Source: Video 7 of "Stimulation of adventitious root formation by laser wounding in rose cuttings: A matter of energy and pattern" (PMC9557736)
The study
The authors use a CO2 laser to remove bark tissue near the base of leafy single-node rose cuttings, in strips along the stem or rings around it, and test how wound depth, pattern, position and added auxin (IBA) affect the formation of adventitious roots (new roots arising from the stem).

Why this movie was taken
It is one of four time-lapses of single cuttings with the strip pattern at 5.9 J cm-2: two lengthwise strips, one on the axillary bud side and one opposite. Judging by file number, this is the cut rose Rosa 'Tan09283' without IBA; the file has no label confirming genotype or auxin. The cutting base hangs in water in a dark, aerated hydroponic box. A web camera photographed it about every 2 h under an LED strip, in a run of up to 28 days. One view, no fluorescent markers; colours do not report any molecule. No clock is printed. Scale bar 10 mm.

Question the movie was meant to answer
How do the laser-wounded areas and the cut base change over time, and do callus (wound-repair tissue) or roots appear, when and where?

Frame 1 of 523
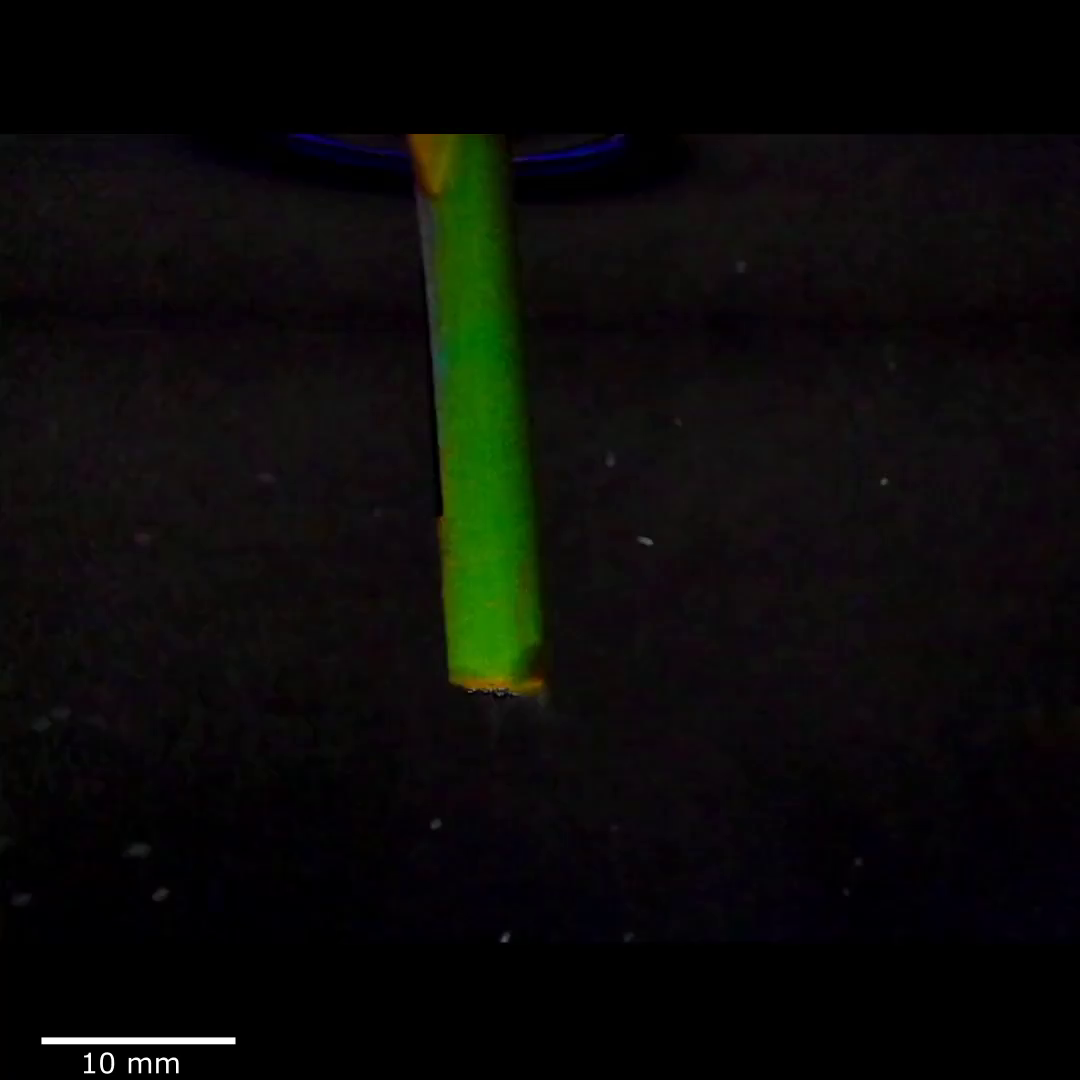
This rose cutting is a severed stem segment that must seal its wounds and, if it is to survive, build a new root system. Its bark comprises epidermis, cortex and phloem; beneath lie the cambium, a thin sheet of dividing cells, and then wood and pith. In cuttings generally, leaf and bud supply auxin and the leaf supplies sugars. These move down the stem and collect where the cut interrupts transport. Cells near the cambium and phloem can then re-enter division, forming callus or organising root primordia.

The laser strips add wounds along the flanks, which may block transport locally and expose competent cells. The experiment asks whether these flanks join the cut base as sites of callus and root formation, here probably without added IBA.

At the start, the stem shows no visible regeneration. Its bark is smooth and evenly chlorophyll-rich, and the base ends in a flat cut with a thin discoloured rim, without swelling or roots. Above a step in the outline about 9 mm from the base, one flank is recessed behind a dull margin for some 17 mm, probably a laser strip seen edge-on where bark was removed. The opposite flank has a dark patch at the base, possibly damaged tissue. Wound depth and early cell divisions cannot be judged from this surface view.

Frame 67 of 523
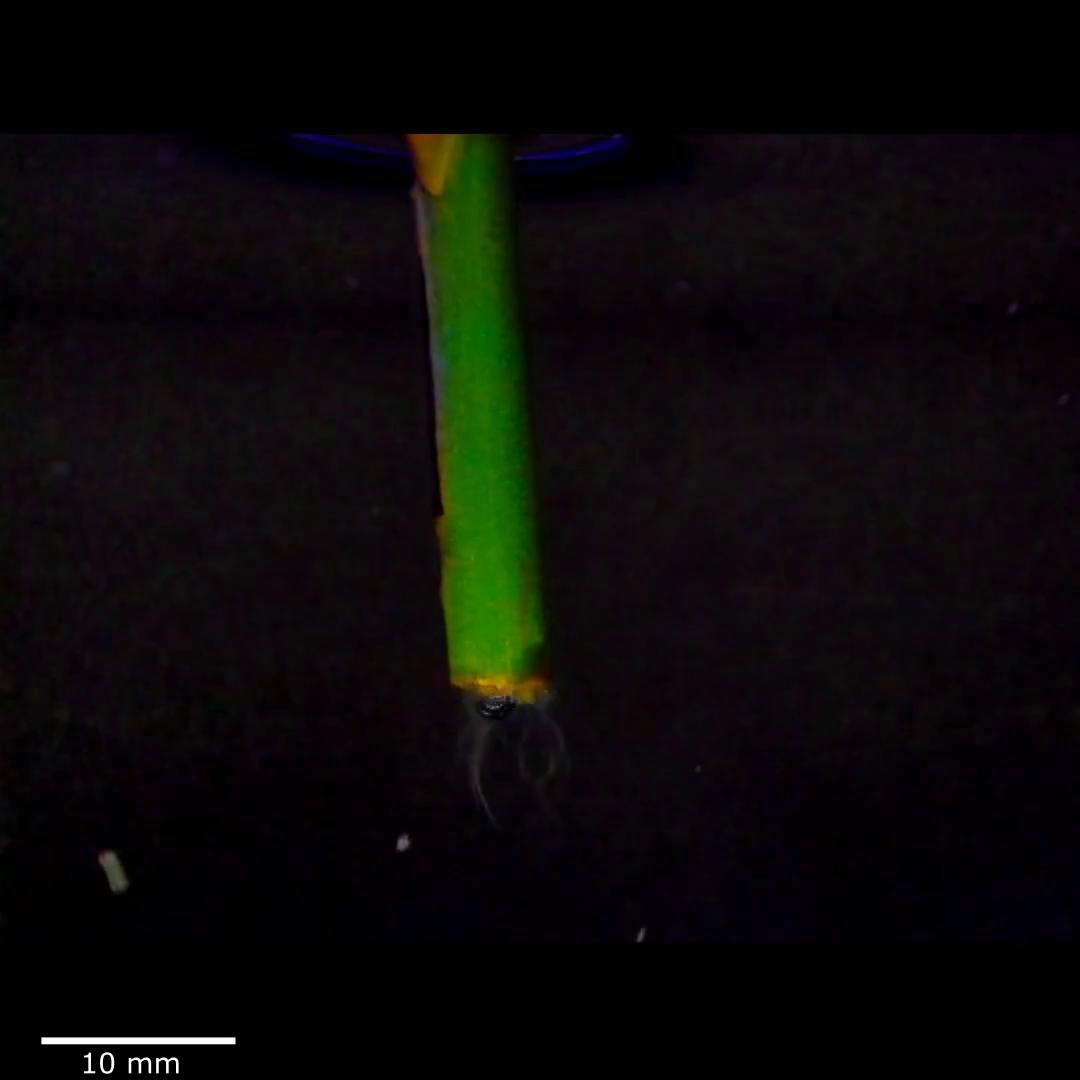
The cutting is in its early wound phase: the cut base changes while the rest of the stem stays intact, and no root has emerged over these first several days. The discoloured rim at the cut has become thicker and more uneven, bulging slightly on the side of the dark patch. This could be oxidised phenolics and dying cells sealing the wound, the first callus from cells near the cambium, or both.

Pale, wispy filaments appear beneath the cut early on and lengthen to about 6-7 mm. They are too thin and translucent for rose adventitious roots, and they bend and change direction as if drifting in the aerated water. They are probably microbial growth or mucilage, fed by sugars leaking from cut cells. A dark, glinting body below the pith region also enlarges, possibly a trapped gas bubble or extruded material.

The laser-wounded flank discolours slightly more but shows no clear callus. The bark stays chlorophyll-rich, so its tissue is probably still alive. Any root primordia would still be hidden inside.

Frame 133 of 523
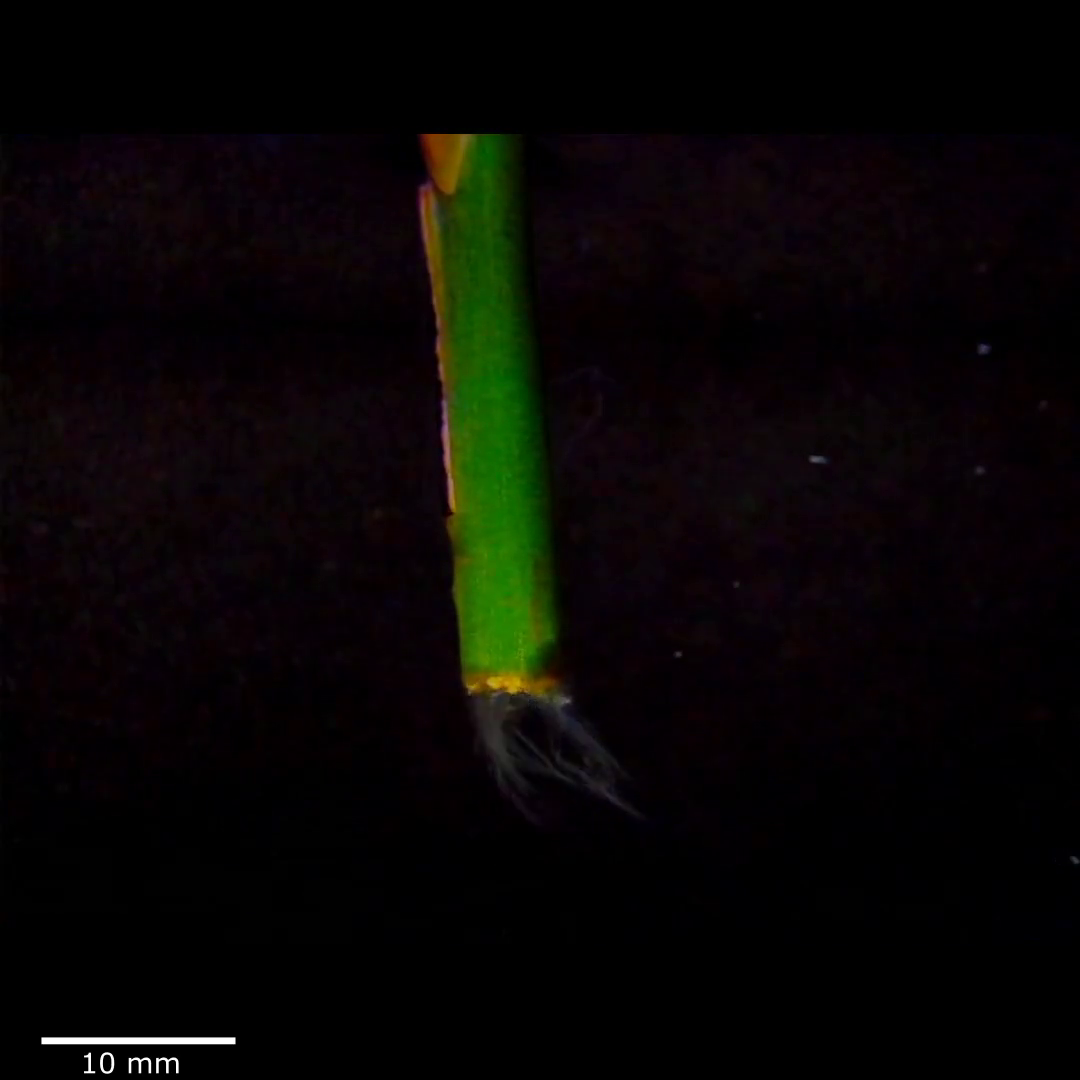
The laser-wounded flank is now probably forming callus. Above the step in the outline, the recessed wound margin changes from a thin, dull edge into a paler, thicker and finely lumpy ridge about 17 mm long. It builds up gradually, with the lower part clear first and the bumps most distinct at the end. Slight turning of the stem may expose more of the strip, but would not easily explain the new lumpiness.

Bark removal probably left living cells near the cambium, which are dividing and enlarging to cover the wound. Their exact origin is hidden.

The cut rim stays uneven with little added swelling. The dark body beneath it enlarges, then disappears abruptly, favouring a gas bubble. The filaments become denser but remain flexible and wispy, as expected of microbial growth. No convincing root has emerged, and the intact bark remains chlorophyll-rich.

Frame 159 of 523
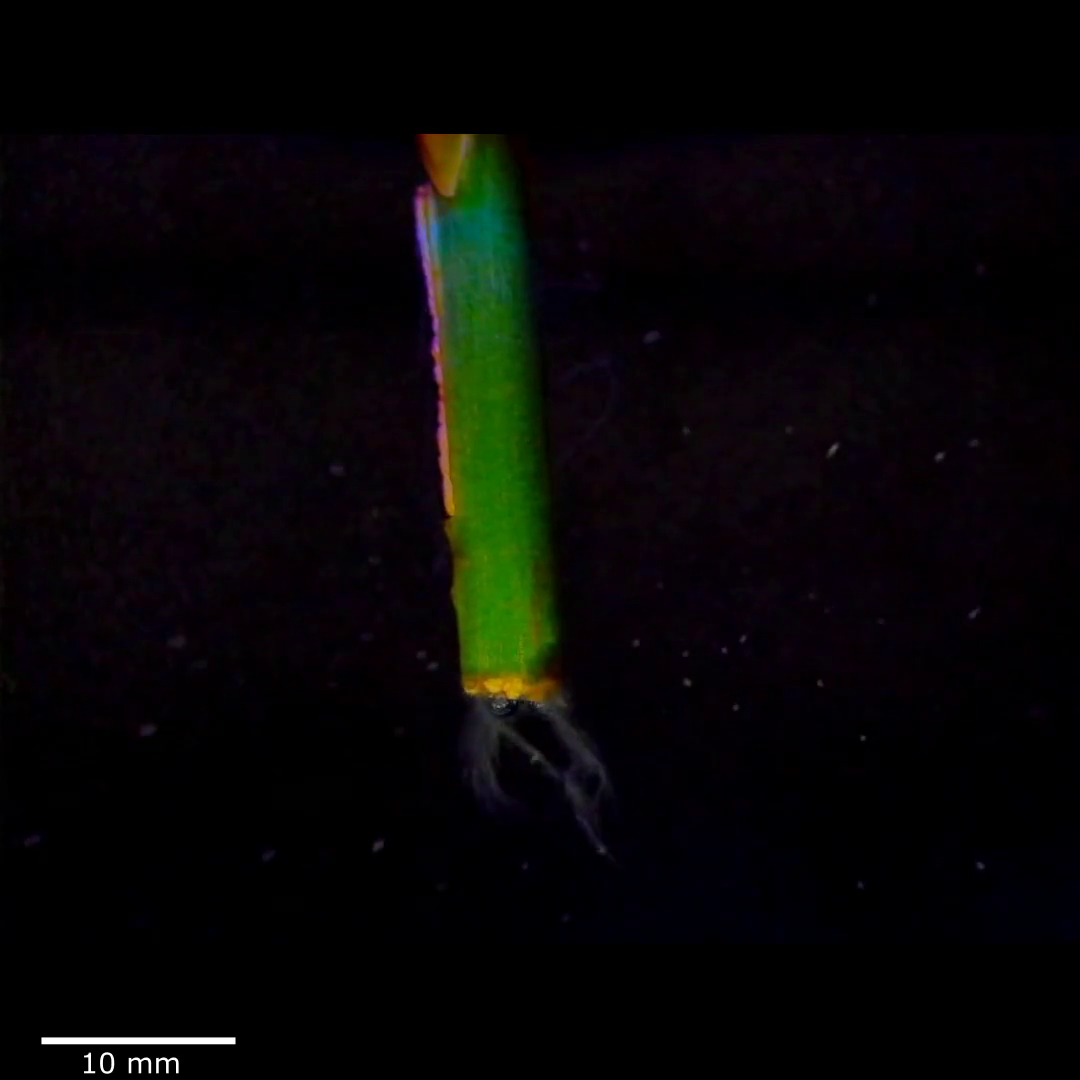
The callus on the laser strip is probably still growing slowly outward, as living cells left near the cambium divide and swell into the space where bark was removed. The lower ridge becomes slightly thicker and its small bumps stand out more, including toward the middle of the strip. Some of this begins before an abrupt change in lighting partway through the interval, but the brighter upper margin cannot be counted as growth, nor can the new sheen on the bark above be read as a change in pigment.

The cut base lags behind this flank: its lumpy rim hardly enlarges and no root emerges. Slower regeneration there could reflect more tissue damage or microbial colonisation, but this is a guess. The filaments swing sideways and back down between frames, too freely for rose roots, which supports microbial growth or mucilage. A round, glinting body reappears under the cut, again most likely a gas bubble. The intact bark shows no visible decay.

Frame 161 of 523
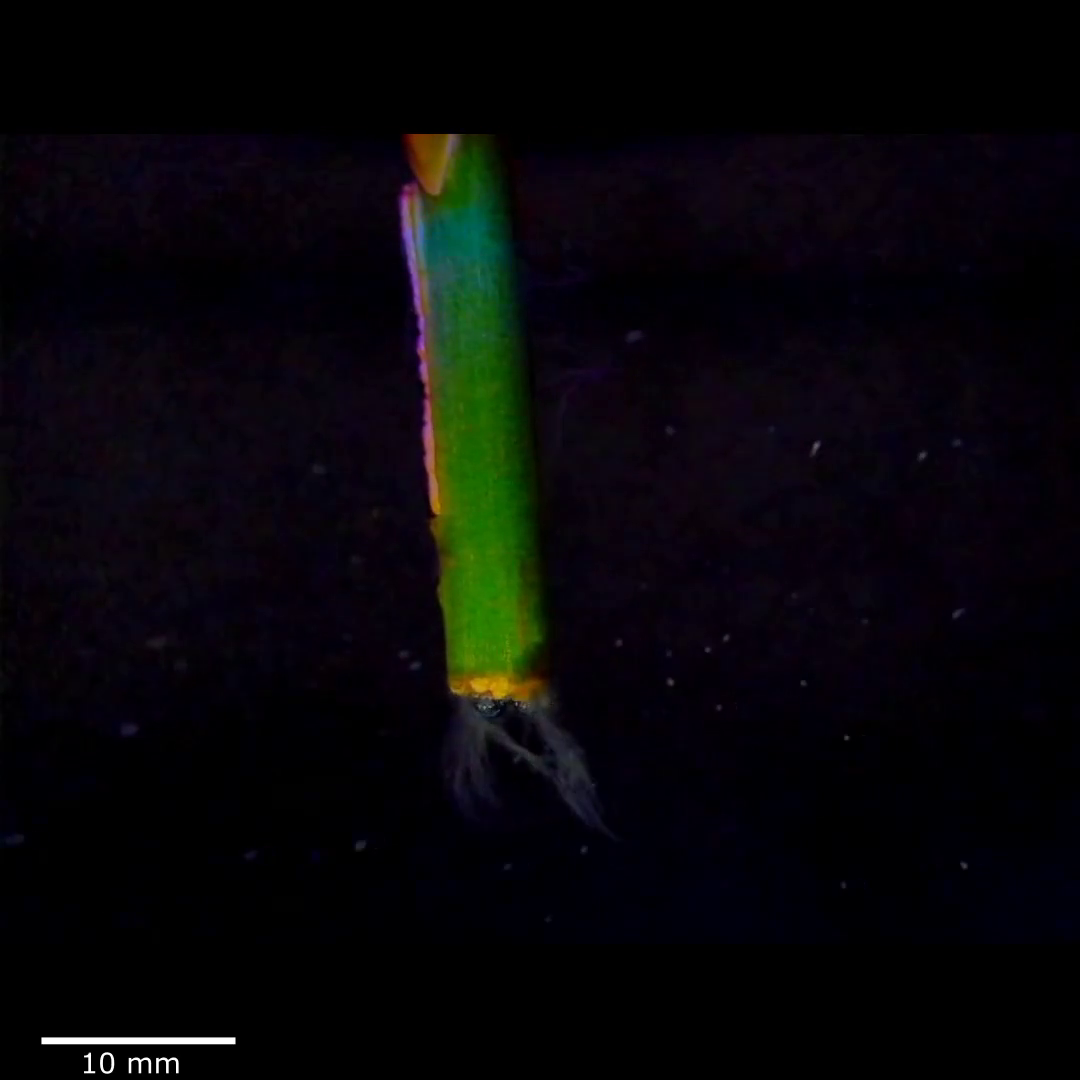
The cutting shows no measurable regeneration over these two steps, roughly 4 h at the stated interval. The callus ridge on the laser strip keeps the same thickness and pattern of bumps, the cut rim keeps its lumps, and no root tip breaks the bark or base. The stem and surrounding specks shift sideways together, so this is a change of view, not bending. The pause is expected, because callus thickens through many rounds of cell division and enlargement, too slowly to register in a few hours. Any cell activity continues out of sight.

Only the filaments visibly rearrange. Below the cut, the looped strand collapses into a narrower wisp, and its tip swings about 1 mm away from the stem axis. A very faint thread beside the flank opposite the callus also changes its curve. Such reshaping fits loose microbial strands or mucilage moved by aerated water, not roots. If the thread is attached there, that flank may also be leaking nutrients, but its attachment is unclear.

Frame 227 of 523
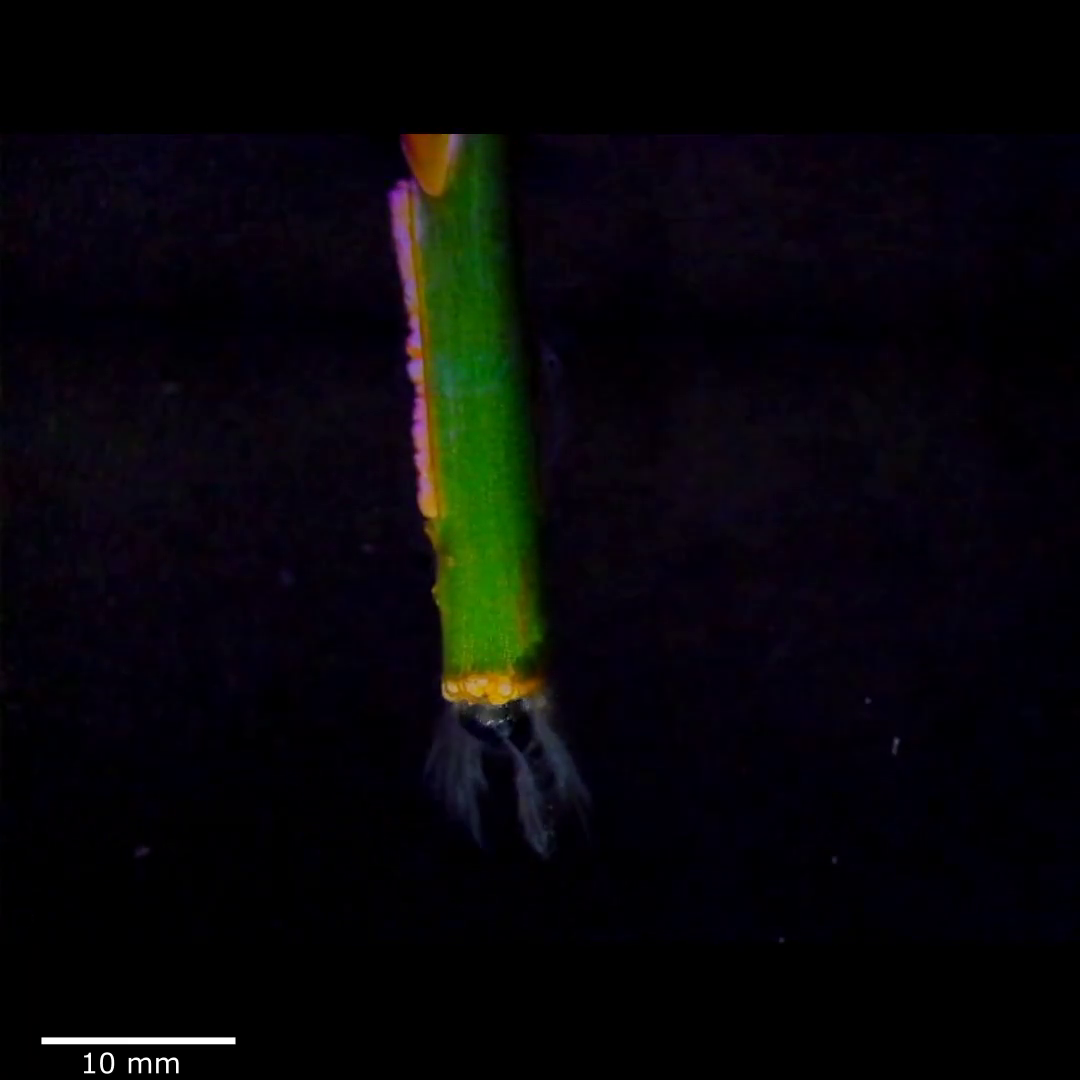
The cutting is now building callus at both wounds, so the base no longer lags as clearly as I described earlier. At the cut, the uneven rim gradually resolves into rounded, pale nodules, clearest toward the middle and the laser-strip side. This favours living callus over a mere seal of dead, oxidised cells. The nodules probably arise from local clusters of dividing cells near the cambium, which then swell. Beside the dark patch, the rim stays flatter, perhaps because fewer cells survived there, but the patch does not visibly spread.

On the strip, the callus ridge pushes outward by roughly 0.3-0.6 mm and its bumps become fuller, now up to the top, though slight stem turning may exaggerate this. A small bump also becomes more distinct below the strip, about 5 mm above the base. It could be a swelling lenticel, callus or an early root, but no elongating tip identifies it.

No root has emerged, so callus is advancing ahead of visible rooting. The filaments only regroup into separate tufts.

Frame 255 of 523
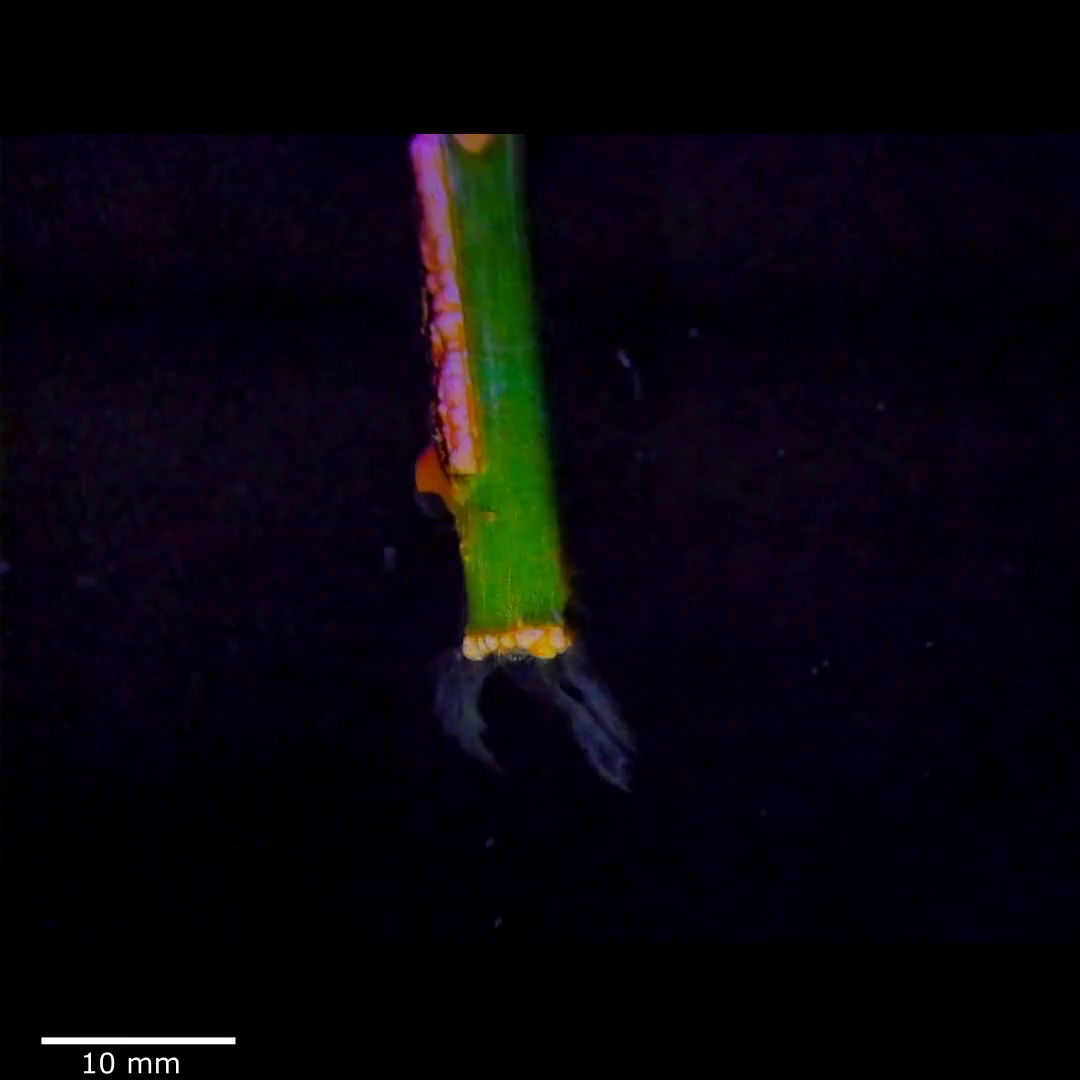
The cutting is still in its callus phase, with slow growth and no identifiable root. Over most of the interval the cut-base nodules become slightly rounder and fuller, as expected if dividing cells near the cambium keep enlarging, while the strip callus hardly changes.

Near the end the stem abruptly turns, bringing the laser strip toward the viewer and hiding the dark patch, so the wider wound tissue is not sudden growth. The new face shows pale callus lobes packed along the bark edge, separated by darker grooves. Beyond them runs a dark, ragged line, either the charred far edge of the strip or floor not yet covered, so this view cannot tell whether callus arises at the margins or across the floor. In similar, shallower strips on Rosa canina, which spared the phloem, callus and new phloem and xylem formed in the wound itself (PMC11682910). Callus nodules also line the newly visible cut rim, so base repair extends around more of the stem.

A broad, blunt projection of roughly 2 mm appears below the strip with the turn. It could be lifted bark, a prickle or callus previously hidden behind the flank; its shape and sudden appearance do not establish a root.

